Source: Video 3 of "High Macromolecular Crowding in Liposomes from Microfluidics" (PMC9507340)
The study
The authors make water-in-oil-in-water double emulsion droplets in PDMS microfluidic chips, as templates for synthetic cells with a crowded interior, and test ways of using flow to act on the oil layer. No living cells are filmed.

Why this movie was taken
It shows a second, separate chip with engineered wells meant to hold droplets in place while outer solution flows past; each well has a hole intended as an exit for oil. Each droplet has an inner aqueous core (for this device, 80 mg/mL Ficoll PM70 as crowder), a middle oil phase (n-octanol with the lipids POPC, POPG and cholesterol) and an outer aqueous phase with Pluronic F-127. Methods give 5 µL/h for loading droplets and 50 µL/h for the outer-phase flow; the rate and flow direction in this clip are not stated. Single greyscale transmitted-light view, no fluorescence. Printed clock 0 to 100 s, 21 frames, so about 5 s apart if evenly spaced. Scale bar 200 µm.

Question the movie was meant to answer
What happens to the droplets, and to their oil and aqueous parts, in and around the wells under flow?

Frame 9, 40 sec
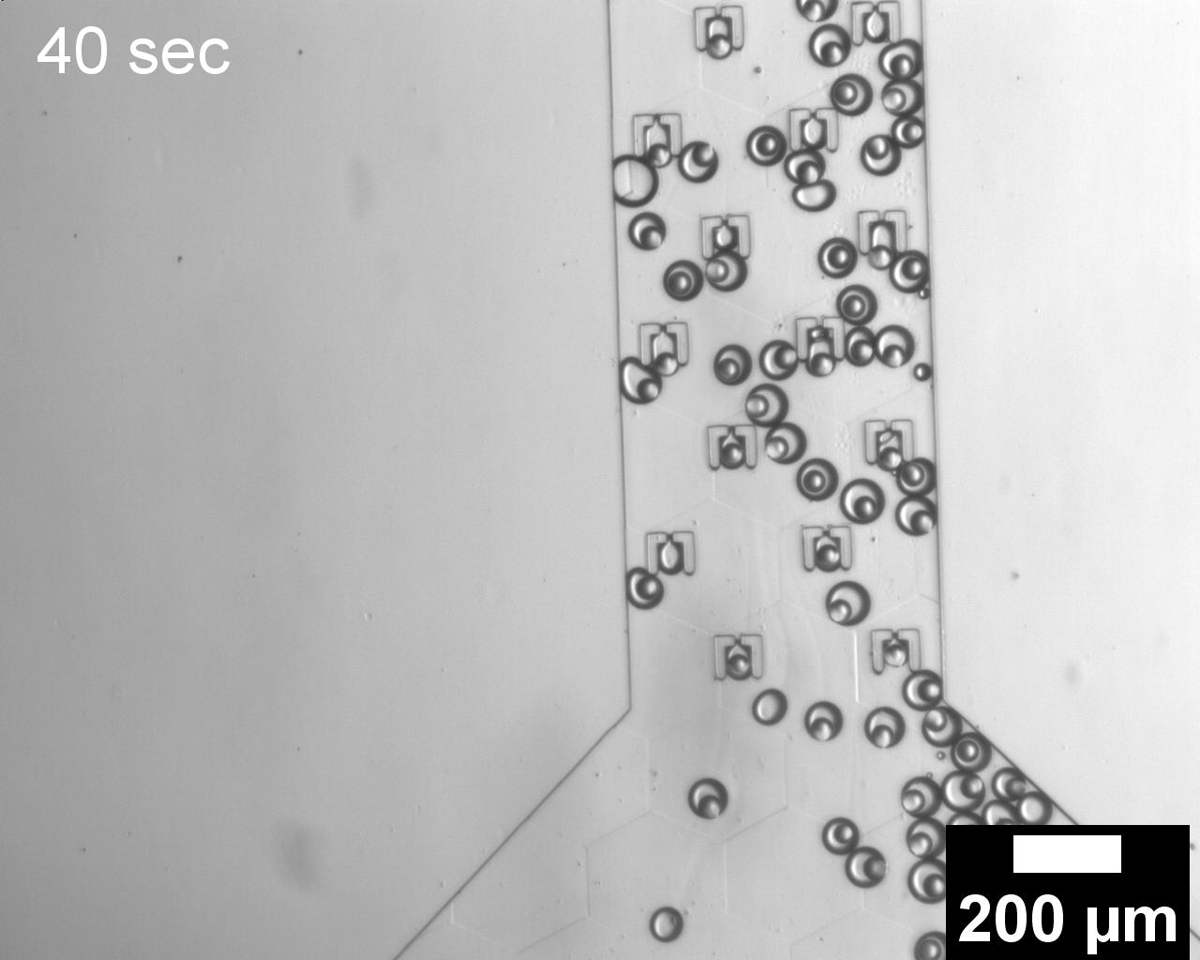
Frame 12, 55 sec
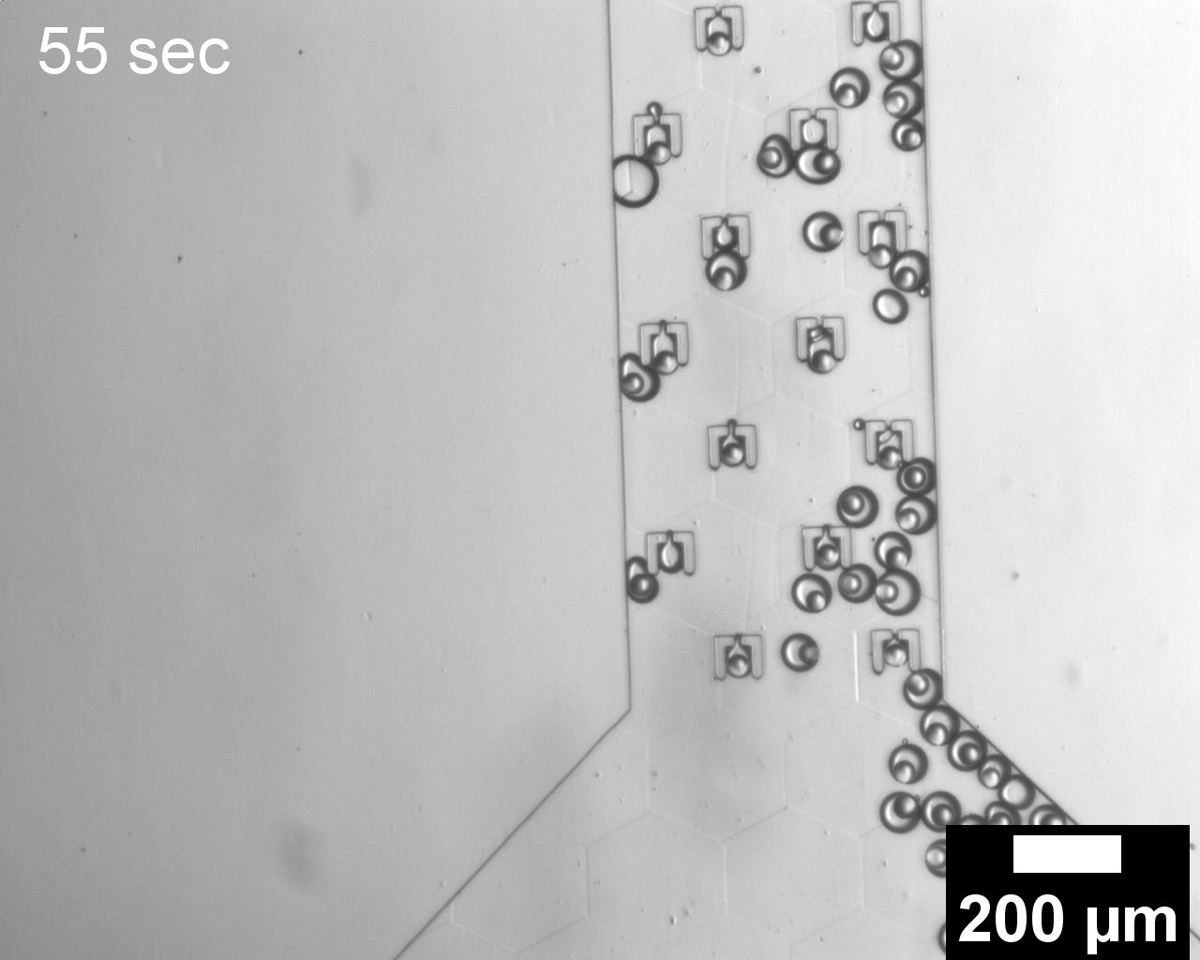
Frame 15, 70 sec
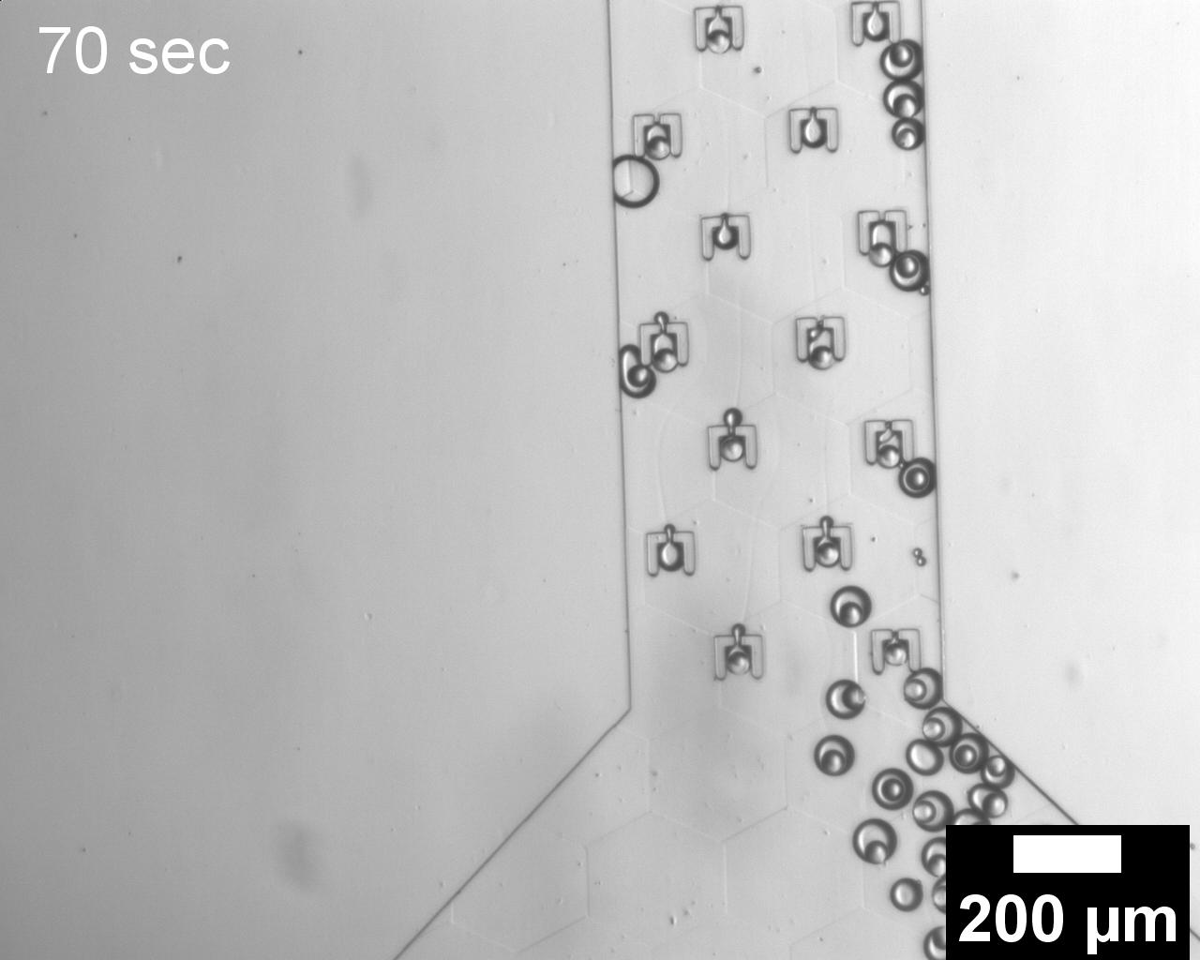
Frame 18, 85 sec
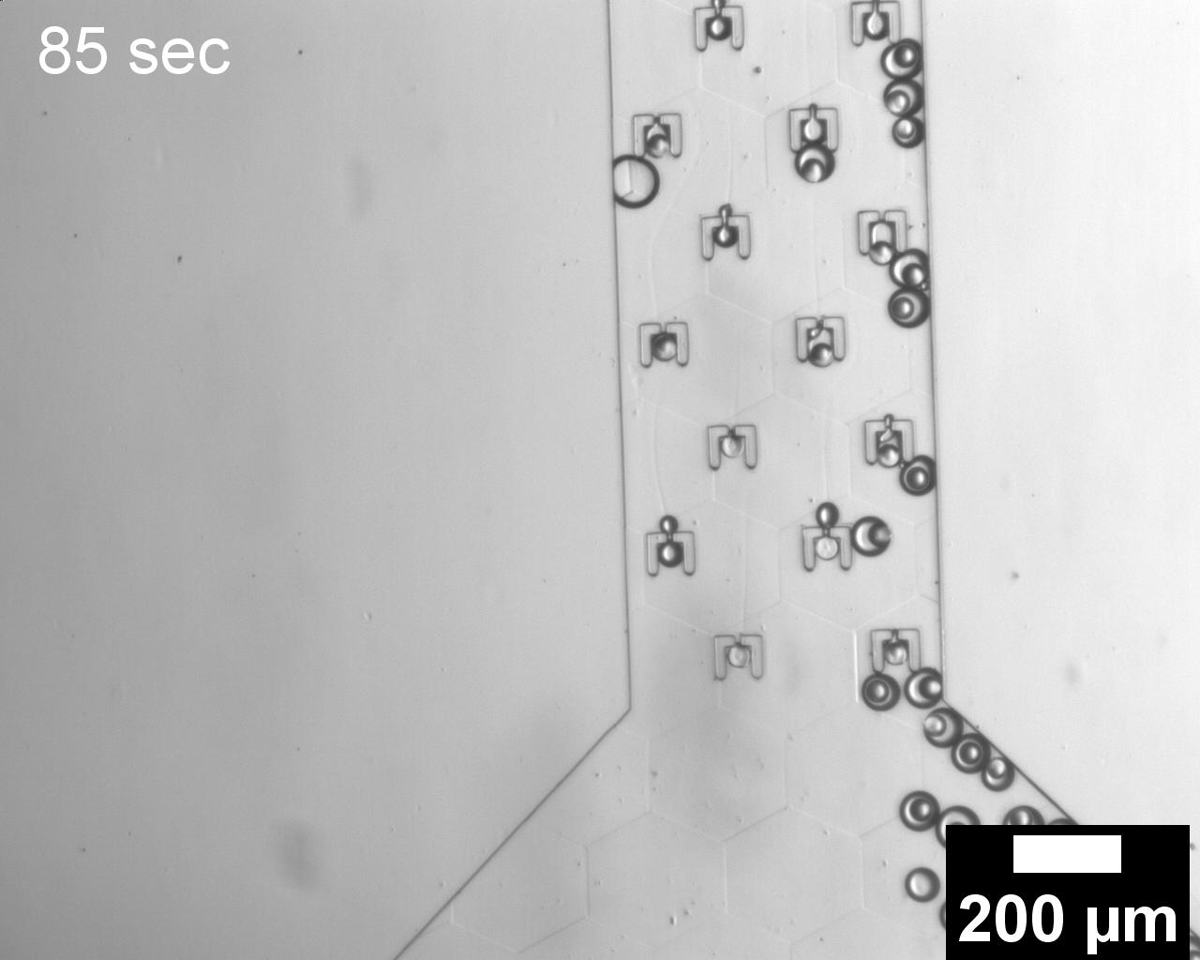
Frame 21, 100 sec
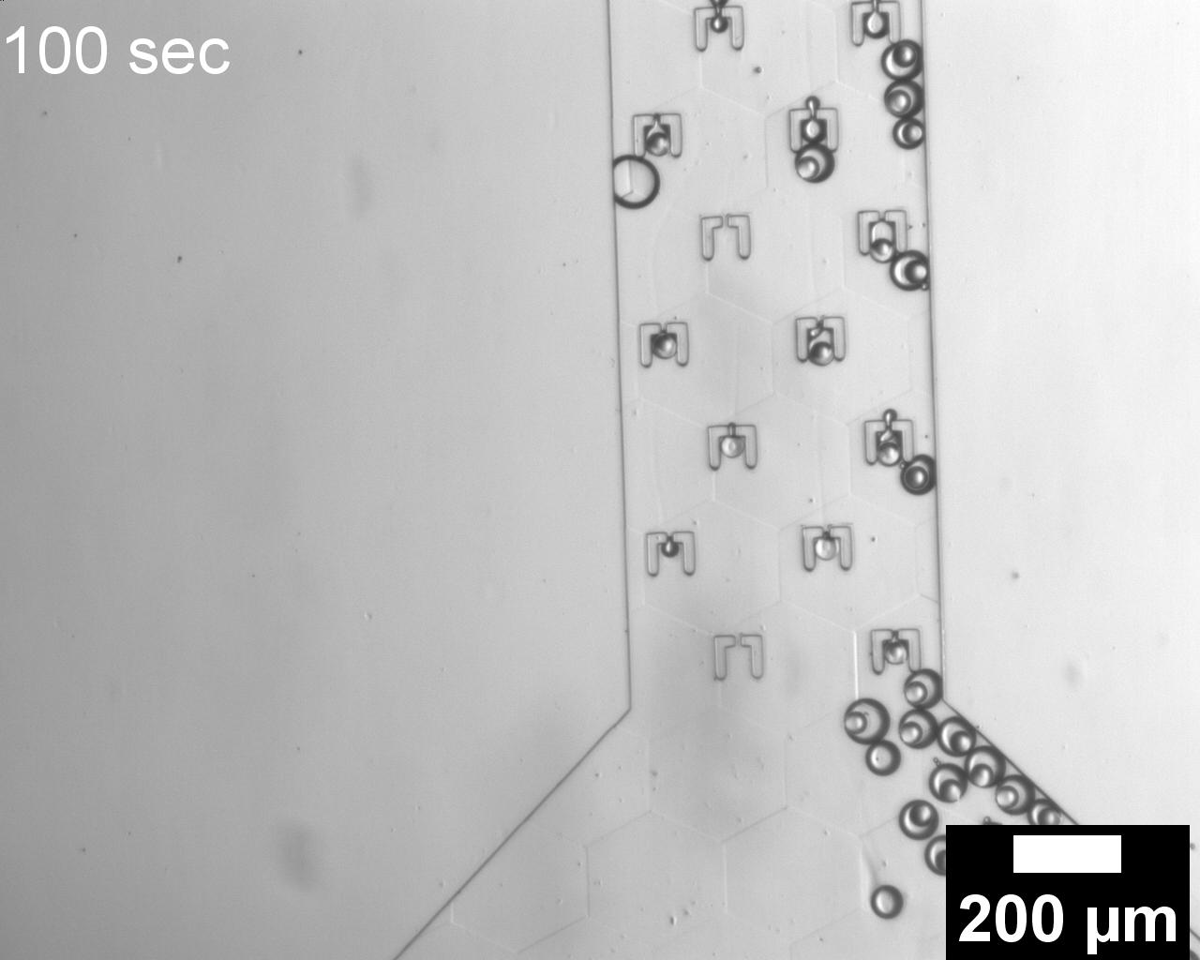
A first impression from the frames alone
Oil release follows position across the channel: wells beside the droplet-lined wall barely release, while those on the open side nearly all do. Frames: by 100 s, all three captives beside the open wall and all four in the central column have lost a bead, been stripped or drained. In the next column only about one of three has clearly done so. None of the four beside the droplet-lined wall has visibly lost a bead; at most they carry necks or small tips. The free-droplet pack clears first from the open side and lingers along the other wall, where stalled droplets sit next to the wells throughout. Inference: cross-channel flow is uneven, or parked droplets shield wells or lower the pressure across their holes. This could explain the delays that the notes attribute to slanted internal boundaries, since those captives are also on the slow side. Droplet content is an alternative cause.

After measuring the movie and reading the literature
Oil leaves wells sooner on one channel side
In one recording, all 7 trapped droplets in the two left-hand columns of wells lost oil through the exit hole within 100 seconds, against 1 of 7 in the two right-hand columns, where loose droplets cleared late; the cause is not tested.

What cannot be tested comes first: there is one fill, no velocity map, no mirrored flush, and the other two movies show no wells. What follows is a pattern in 14 wells, with an inferred cause.

The movie asks whether oil can be pushed out of trapped double emulsions through a hole behind each well. It can, but unevenly. Scored by eye, all three captives in the left-wall column and all four in the next had lost a bead, been stripped or drained by 100 s, against one of three in the third column and none of four by the right wall. That is 7/7 against 1/7 (Fisher p=0.0047). The two middle columns alone do not differ significantly (p=0.14), and streamwise position shows no trend. The right-wall zero is soft: one exit lies at the frame edge and one captive held little oil from the start. Two right-hand wells were still growing beads when the clip ended, so 'barely release' may be 'release late'. Whether growth is also slower cannot be decided with two wells (p=0.29).

Nominal plan geometry is not the reason: the drawing is close to mirror-symmetric and measured wall gaps match. The three-inlet chip was loaded through one arm and flushed through another, and loose droplets cleared from the left first, persisting at the right to the end. Uneven flow history is the best inference, at about 50%.

The tests of mechanism are mixed. Unreleased wells had loose neighbours more often (median of all frames against 14%; p=0.046), but this is confounded with column. C1a released with a neighbour in 14 of 14 frames, C1b in 10 of 14, and C3b failed with one in 3 of 14. Background subtraction shows fine trails, perhaps dissolved octanol; one bends around a well with a wedged droplet and straightens afterwards (one case, by eye). But trails do not predict release: C3a, C3b and C4b have them and did not release, C1b released with almost none (p=0.055).

Captive content is the main rival. Grouping by appearance keeps the left-right order (p=0.008), but I grouped knowing the outcome, and the automated size measure is contaminated.

The paper reports an experiment-dependent yield but, in the passages and figures read, no position dependence. That obstructed traps divert flow, and that dewetting needs local force, is known. What is new is only this count by column. It is useful for chip design and modest in interest.

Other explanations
1. Shielding by wedged neighbours as the sole cause, about 10%. FOR: occupancy association p=0.046, but occupancy and column are confounded. AGAINST: C1a and C1b released while occupied; C3b failed while mostly clear. Neither necessary nor sufficient.

2. Captive differences (content, size, internal slanted boundary), about 25%. FOR: C3b and C4c have slanted boundaries, C4d is oil-poor, C3b and C4b protrude; C3b fits this better than flow. AGAINST: within four by-eye classes the left-right order remains (oil-like C1c, C2b released, C3a, C4a not; core-protruding C1a, C1b, C2a released, C3b, C4b, C4c not; stratified permutation p=0.008), but I classed them knowing the outcome. An automated area measure shows no difference (p=0.28; extent p=0.11), but it is contaminated where another droplet touches, so it is weak evidence of absence.

3. Different fluid on the right (octanol-loaded, other surfactant or viscosity), about 5%. FOR: weak trails at C4c and C4d. AGAINST: composition cannot be seen; emulsion is stored in OP. Not separable from slow flow here.

4. Uneven hole or channel height, about 5%. Plan gaps match; the 10 µm hole (about 5 px) and the height are not resolved.

5. Chance arrangement of 14 captives in one fill, about 5%. Small p-values, but post hoc and non-independent.

Field-edge artefact affects only the C2a and C4a beads.

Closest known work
NEAREST OPENED: PMC4661846 (opened, passages): simulated hydrodynamic cell trap; trapping depends on flow-resistance ratio, and an occupied trap cuts flow through it and diverts it to the bypass. Same: local flow and obstruction set what happens at a trap. Differs: one simulated cell trap, no oil release, no columns.

PMC13014223 (opened, passages): double-emulsion dewetting needs solvent removal plus force; complete separation seen near the outlet where evaporation-driven flow is present. Same: oil detachment depends on local flow and place. Differs: hexanol/paraffin oil, no wells, postdates the source.

PMC9507340 (source, opened): same movie, no spatial analysis.

PMC8609574 (opened, passages): a washing stream at a Y-junction holds a vesicle suspension to one sidewall. Differs: no wells.

PMC6187229 (opened, passages): slit-trap geometry and flow. PMC7142477 (opened, passages): vesicles at posts, no position result in passages read.

Abstract openings only: PMC10673488 (droplet through a slit), PMC5017192 (double emulsions trapped and aspirated).

LEFT AS NEW: the count by column of oil release in a trap array (7/7 v 1/7, one fill). Ten searches found no such report.

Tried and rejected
Velocity map: droplets are replaced between 5 s frames; overlap is only a coarse persistence index. Streamwise order: no trend. Trail as a predictor of release: fails (p=0.055, four clear exceptions). Size as an explanation: p=0.28, contaminated measure. Delay-not-rate: p=0.29, n=2, withdrawn. Shielding alone: exceptions both ways. Automatic protrusion area is contaminated by passing droplets in early frames and at C4d and cannot work at C2a, C4a, so release was read by eye. Automatic tracking of the C1c trail locked on to the parked droplet, so rerouting is a visual reading of one case. Bead volume not derived.

